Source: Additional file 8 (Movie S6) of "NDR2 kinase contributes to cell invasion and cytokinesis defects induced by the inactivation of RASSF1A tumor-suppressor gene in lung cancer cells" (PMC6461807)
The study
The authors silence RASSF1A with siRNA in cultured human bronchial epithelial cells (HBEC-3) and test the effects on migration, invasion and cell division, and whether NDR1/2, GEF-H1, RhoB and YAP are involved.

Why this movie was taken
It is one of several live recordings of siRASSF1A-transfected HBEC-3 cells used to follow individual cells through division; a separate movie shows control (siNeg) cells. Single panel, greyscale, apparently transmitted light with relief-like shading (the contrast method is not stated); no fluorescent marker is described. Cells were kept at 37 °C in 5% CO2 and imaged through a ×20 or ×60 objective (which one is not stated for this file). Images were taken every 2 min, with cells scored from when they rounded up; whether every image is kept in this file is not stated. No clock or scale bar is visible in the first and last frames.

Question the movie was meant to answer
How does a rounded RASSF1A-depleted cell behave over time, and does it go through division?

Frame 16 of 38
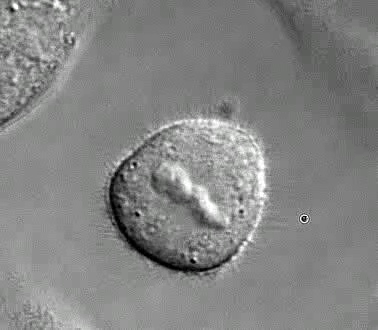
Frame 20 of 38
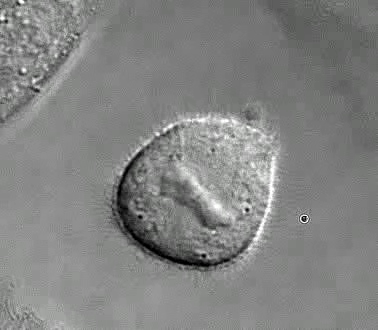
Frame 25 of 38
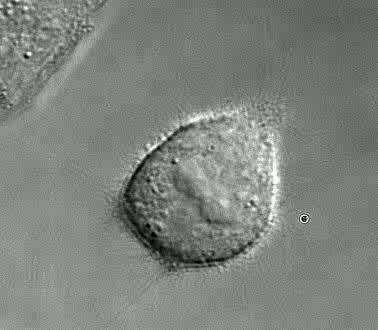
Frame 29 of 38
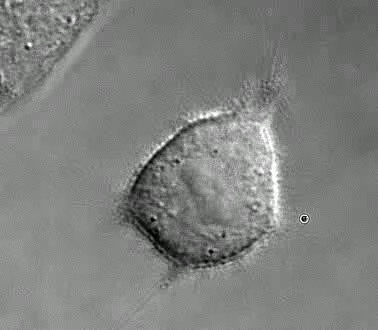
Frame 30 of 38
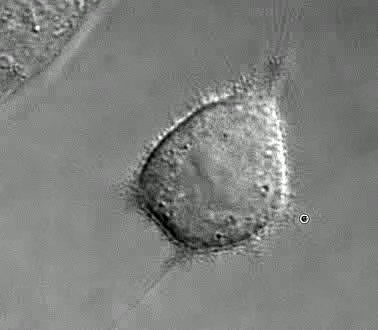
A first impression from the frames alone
The cell loses mitotic roundness before any visible anaphase. Frames: the near-circular outline becomes a teardrop (16-20), then a polygon with fibre-bearing corners (25-29). The chromosomes still form one central band, with no separated sets, furrow or clear gain in body area. Knowledge: rounding normally holds until anaphase, and the cell respreads after cleavage. Inference: cortical tension or adhesion release may fail independently of chromosome state. Rho misregulation through GEF-H1 after RASSF1A loss is one candidate; early or partial mitotic exit is another. Late focus drift may exaggerate the corners, but the teardrop forms while the chromosomes are still well defined.

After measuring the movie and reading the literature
Mitotic cell turns angular before visible chromosome separation
One RASSF1A-depleted cell changes from round to slightly teardrop-shaped while its chromosomes still form a sharp single band, but the later, stronger angularity coincides with signs that the focus was sinking towards the cell's anchored base, so a real collapse of rounding is not proved.

The tests that would settle this cannot be run: there is no z-stack of this live cell, no DNA, cyclin B, adhesion or Rho marker, and no control filmed through metaphase. The claim rests on one cell (1 of 1 here, 0 of 5 other movies).

Adherent cells normally round up for mitosis and respread after the chromosomes part. The first reader saw a RASSF1A-depleted cell become angular while its chromosomes were still one band.

The early part holds up. Until frame 12 the outline is nearly circular (radius ratio about 1.10); the ratio reaches 1.20 by frame 20. Over frames 16-20 the chromosome plate is sharp and the cross-section steady. A small teardrop tip therefore forms before visible chromosome separation. The same profile finds two chromosome sets in the control division and in Movie S7, and none here to frame 29.

The later polygon is weaker. From frame 21 the plate fades to a third of its contrast, the section shrinks about 9% and basal fibres sharpen, as expected if focus sank towards the dish. One corner fibre was already present in frames 6-8. No lamella or larger body appears by frame 38, whereas S4, S5 and S7 cells spread broadly on exit. Against a purely optical account, vesicle contrast is kept, the neighbour does not sharpen and the upper tip keeps growing.

I favour a modest, real, one-sided shape change exaggerated by focus (60%). Slippage is the main rival (25%): the band broadens as it fades, but defocus would look the same. Rho failure through GEF-H1 is untested; the paper reports normal RhoA and Ect2 staining, and RhoB or GEF-H1 loss is reported to make cells rounder (abstract only).

Movie S7, the only other live depleted cell with chromatin visible before separation, becomes angular as or after its chromatin parts. The control has a single metaphase image, oval. Dependence on RASSF1A cannot be judged.

The parts of the paper opened do not discuss the shape change; Fig. 5b and S9 were read only through the text. It cites this movie for 'round cells never entering into mitosis', yet chromosomes are condensed from frame 1 and form a plate by frames 10-20. That mismatch, in this one example, is firmer than the proposed cortical failure. Slippage and defective rounding are known; what is left as new is only the order of events in one cell.

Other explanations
1. Mitotic slippage or early exit, adhesion returning as Cdk1 falls, about 25%. For: the band broadens and fades without separating, no furrow, fibres and corners grow. Against: no nuclear envelope resolved, body does not enlarge, no lamella by frame 38, whereas S4, S5 and S7 cells spread lamellae on exit; defocus explains the fading as well. Needed test (cyclin B or DNA marker): cannot be run here.
2. Primary cortical or adhesion failure with Cdk1 still high, through RASSF1A/GEF-H1/Rho, about 10%. For: shape changes while the plate is sharp. Against: no marker, one cell, 0 of 5 repeats, one-sided tip; the paper reports normal RhoA and Ect2 staining.
3. Purely optical, no real shape change, about 5%. Against: band contrast high and area steady in frames 16-20 while the ratio rises; a small focus shift there is not excluded. Needed test (z-stack): cannot be run here.
4. Unresolved anaphase seen obliquely (overlaps 1). The same profile finds two sets in the control and S7 but not here to frame 29; after that the chromatin is too blurred.
5. Debris or the neighbour's process pulling the margin. Debris is near the tip in frames 14-22 and gone by frame 23 while the tip grows. A local contribution is possible.

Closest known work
Nearest opened: PMC2834648, live RPE-hTERT cells slip out of drug-induced mitotic arrest (16 of 23) and decondense chromosomes without segregation. Same: non-cancer cells, no normal segregation. Differs: microtubule drug, hours-long arrest, cyclin B measured, fragmented nuclei seen. Left as new: only the order of events in one cell, slight shape loss while a sharp plate is still visible.
PMC3763371 (opened): Ect2 silencing prevents a rigid, rounded metaphase cortex, with z-planes and XZ views. Differs: failure to round up, not late loss of roundness.
PMC6395754 (opened): Cdk1 phosphorylation of DIAPH1 maintains metaphase tension; no RASSF1A.
PMC10104879 (opened): mitotic integrins cannot reinforce adhesion, which prevents spreading in mitosis.
PMC9106588 (abstract only): kindlin degradation is needed for rounding.
PMC3376739 (abstract only): RhoB- or GEF-H1-depleted cells are rounded and spread less, opposite to a simple prediction of early respreading.

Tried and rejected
The texture outline follows fibres and debris, so its circularity (0.95 to 0.4) is not used as cell shape. Automatic roundness of the fixed z-stack failed because the mask merged with the neighbour; only the view in a check is used. Stage drift does not explain the shape: the frame 29-30 jump is shared by cell and neighbour and comes after the teardrop. Band fading cannot be read as decondensation because most focus indicators change with it. Minutes are not quoted because the frame interval of this file is unknown.

